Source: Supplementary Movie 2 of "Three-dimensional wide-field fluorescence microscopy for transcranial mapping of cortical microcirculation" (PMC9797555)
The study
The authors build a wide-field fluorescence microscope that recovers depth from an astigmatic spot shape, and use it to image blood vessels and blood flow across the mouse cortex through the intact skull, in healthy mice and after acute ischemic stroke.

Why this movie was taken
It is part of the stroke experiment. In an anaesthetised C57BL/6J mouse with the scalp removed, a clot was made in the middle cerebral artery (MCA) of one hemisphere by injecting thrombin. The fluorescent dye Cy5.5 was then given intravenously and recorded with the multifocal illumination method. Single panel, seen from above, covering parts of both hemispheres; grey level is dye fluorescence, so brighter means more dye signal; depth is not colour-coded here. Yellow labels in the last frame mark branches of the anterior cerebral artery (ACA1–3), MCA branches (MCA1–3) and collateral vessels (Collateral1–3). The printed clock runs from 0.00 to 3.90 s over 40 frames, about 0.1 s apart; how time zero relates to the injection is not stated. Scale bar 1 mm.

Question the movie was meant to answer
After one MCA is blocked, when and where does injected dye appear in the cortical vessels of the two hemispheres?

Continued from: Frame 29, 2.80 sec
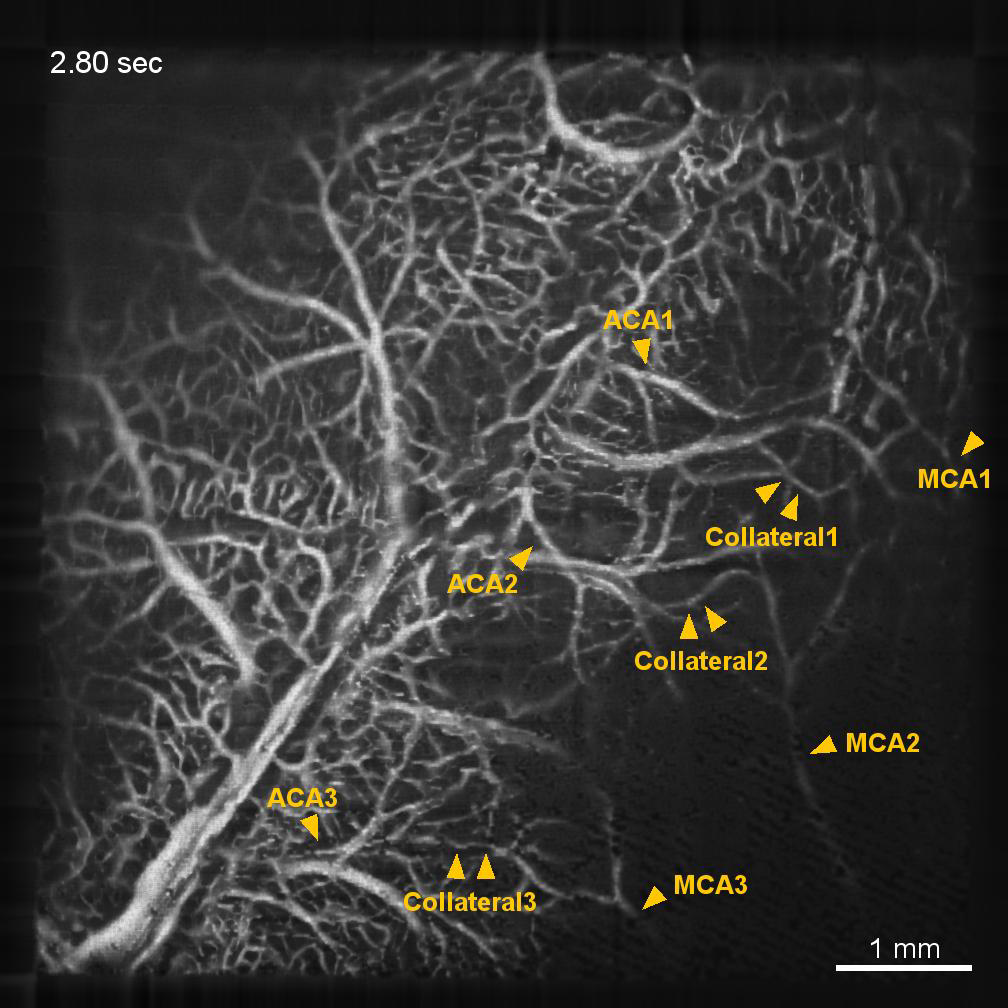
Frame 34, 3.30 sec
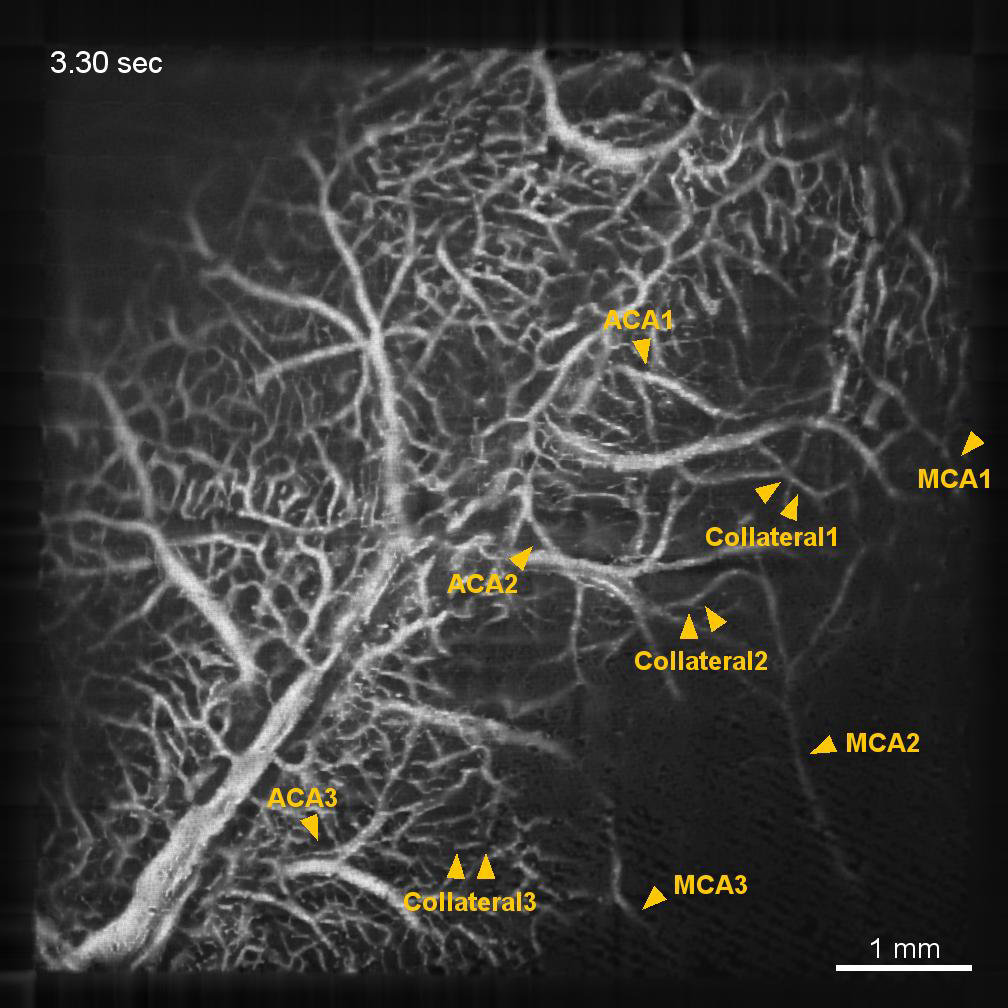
Arterial filling is near a plateau, with the remaining gains mainly in veins draining the collateral-fed cortex. The vein beneath ACA1 brightens by about a quarter, and a soft-edged vessel near the root of ACA1 becomes clearer, probably another vein receiving dye after slow small-vessel transit. A probable vein between ACA2 and ACA3 also stands out better, but still fades at the edge of the dark territory.

The ACA stems remain bright, so dyed blood is probably still arriving and the first bolus has not washed out. The MCA2 trunk now stays about level. At its fork, however, the rim of the core is changing: the faint broad vessel running from the Collateral2 vein toward the fork strengthens, and a thin vessel beside the sister branch appears. The broad one fills late and joins a known vein, so it is probably a vein beginning to drain tissue at this rim. Beyond that rim, no fine network or vein joins MCA2, which keeps very slow flow or poor downstream perfusion likely, with weak detection still possible.

The dark strip within the midline channel continues to close, and the edge facing the stroke side rises further while the opposite-side edge holds. That supports two streams in one sinus, the later one carrying dye from slower-draining cortex.

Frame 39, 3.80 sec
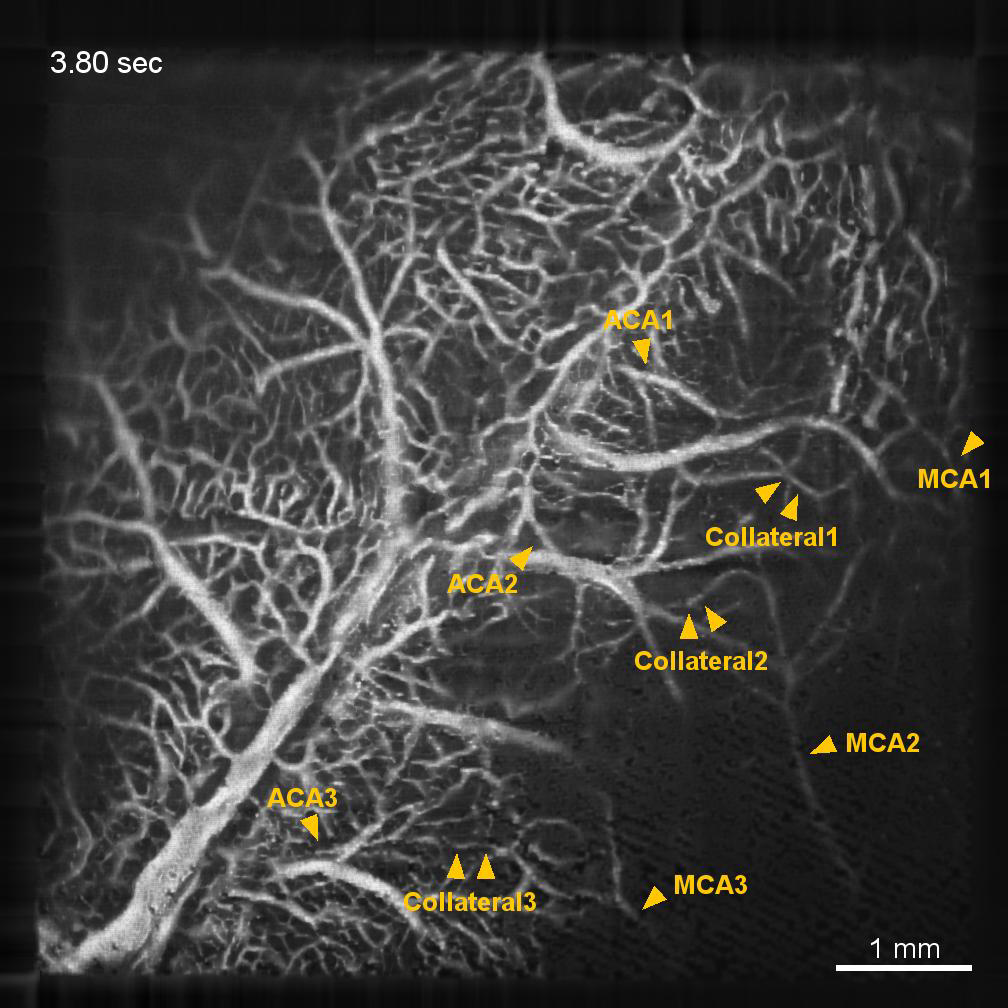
The arteries have reached a plateau while dye still collects in the slowest veins. The opposite hemisphere's veins gain only a few per cent and its fine network looks steady, whereas the vein beneath ACA1 and the one medial to Collateral2 keep gaining, so the stroke side's drainage is still catching up. Along the midline the two streams have nearly merged into one evenly filled sinus.

The clearest change is at the inner edge of the core. The broad vessel between the Collateral2 vein and the MCA2 fork roughly doubles in contrast and now reaches the fork, where it meets a thin vessel lying beside the sister branch. Its late filling and its junction with a known vein make it probably a vein, so a little dye is now passing through tissue at this rim.

The vessel beyond Collateral2 and MCA3 look slightly fainter and the MCA2 trunk holds its level. The ACA stems also slip by a few per cent, so the peak of the dye bolus may be passing, but the change is too close to frame-to-frame fluctuation to call washout.

Farther laterally the cortex around MCA2 and MCA3 still lacks a visible fine network or vein. Severely reduced perfusion remains the likeliest reading there, though weak detection of small vessels is not excluded.

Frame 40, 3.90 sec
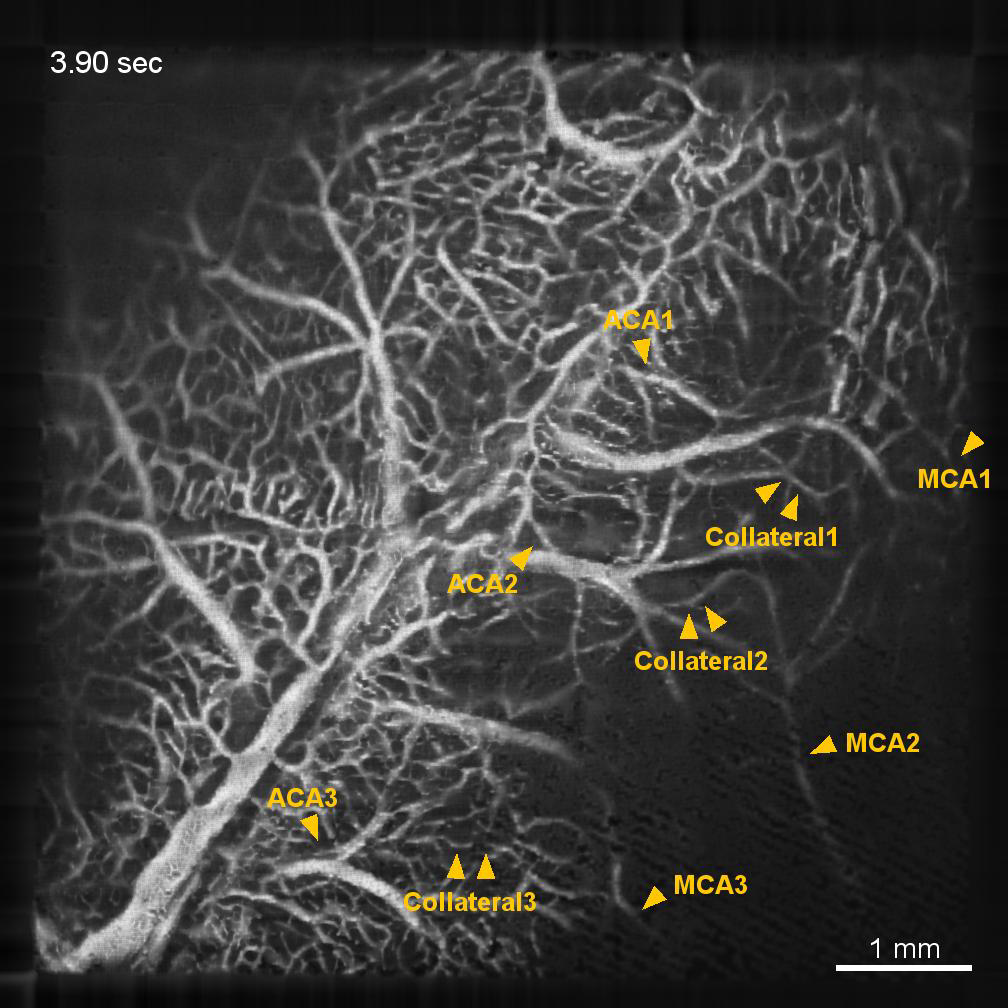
The cortical circulation did not visibly change over this last 0.1 s. The midline channel, the veins of both hemispheres and the ACA stems keep their dye, and small differences in the fine networks are no larger than ordinary frame-to-frame variation. MCA2 stays faint, with gaps that shift between frames, and the slight dimming of MCA3 and the vessel beyond Collateral2 still cannot be called washout.

The movie ends with dye on both sides but distributed unequally. The opposite hemisphere passed it from arteries to veins early, and the ACA-fed strip of the stroke side followed later. Beyond the collaterals, dye entered MCA branches from the ACA side. By 3.90 s a few thin branches and one probable vein had filled at the MCA2 fork, but no fine network appeared there, and neither network nor vein appeared farther out around MCA2 and MCA3. Pial collaterals probably preserve a margin whose edge is still filling, while leaving the core severely underperfused, though slow flow beyond the recording or poor detection of small vessels remains possible.

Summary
After MCA blockage, the cortex depends on ACA blood crossing pial collaterals, so injected dye reveals which vessels still receive plasma. At 0.00 s dye was faintly entering surface arteries, including the thin arch beyond ACA2. By 0.30 s it had passed Collateral2 to a fork in an MCA branch, and by 0.80 s ACA1–3 were continuous with MCA branches through Collateral1–3. Probable veins in the opposite hemisphere filled from about 1.0–1.1 s and were prominent by 1.80 s. From the fork, dye entered a sister branch (about 0.4–0.8 s) and then the MCA2 trunk, which appeared by 1.80 s and roughly tripled in contrast by 2.80 s before levelling off, consistent with slow backward filling. Veins in the ACA-fed strip became clear mostly between 1.8 and 2.3 s and were still gaining at 3.80 s. From about 2.8 s a probable vein began to fill toward the MCA2 fork, but the outer core showed no clear fine network or vein.

The late plateau is arterial rather than venous. From 2.3 to 3.9 s the ACA stems changed by less than about 10%; they look weaker late mainly because the tissue around them brightens. A dip of a few per cent at the end may be the bolus peak passing, but is too small to call washout. The midline sinus filled first along its opposite-hemisphere edge and later along its stroke-side edge, and the darker gap closed by the end, as if two blood streams with different delays ran side by side.

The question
The movie answers this partly: the order and location are clear, but absolute delay is not. Dye fills arteries of the opposite hemisphere, ACA branches on the stroke side and the collaterals early (0.00–0.80 s). Opposite-side veins reach half their final signal at about 1.4–1.7 s; veins of the ACA-fed strip do so at about 2.1–2.4 s, some 0.5–1 s later. Cortex beyond ACA1, around the long lateral segment, gains a fine network. MCA2 fills slowly, and apart from a few thin branches and one late probable vein at its fork, the cortex around MCA2 and MCA3 shows no convincing onward passage by 3.90 s. Unknown injection timing prevents true arrival times. One animal, no pre-stroke recording and uncertain detection of small vessels prevent equating darkness with absent flow. Backward flow is inferred from filling order; in rats it has been measured directly after distal MCA occlusion [PMC7067739].

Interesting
1. The lateral segment beyond ACA1 was faintly visible at 0.00 s, before its link to ACA1 could be traced, and its two ends and the link then brightened together. A second feeder may supply it, or the thin link may simply have been undetectable. Confidence in a second feeder is low. Tracking particles or red cells there would give flow direction, and briefly occluding the link would test dependence on it.

2. Veins near the dark core fade at its edge, but the one beyond Collateral2 lengthened from about 2.8 s to reach the MCA2 fork by 3.80 s. The boundary of drained cortex may therefore be a zone of long transit rather than a fixed line of no flow. Confidence is moderate. A longer recording, OCT angiography and later infarct histology could test whether late-draining tissue survives. Early repeat imaging would matter, because clots made with thrombin in mouse MCA often reopen within hours [PMC3500336].

3. Around the ACA2 stem the fine network stays sparse although the artery fills early. Collateral diversion might lower local capillary perfusion, but depth, skull or normal vessel density could explain it. Confidence is low. Two-photon capillary imaging of the same area before and after occlusion would distinguish these.

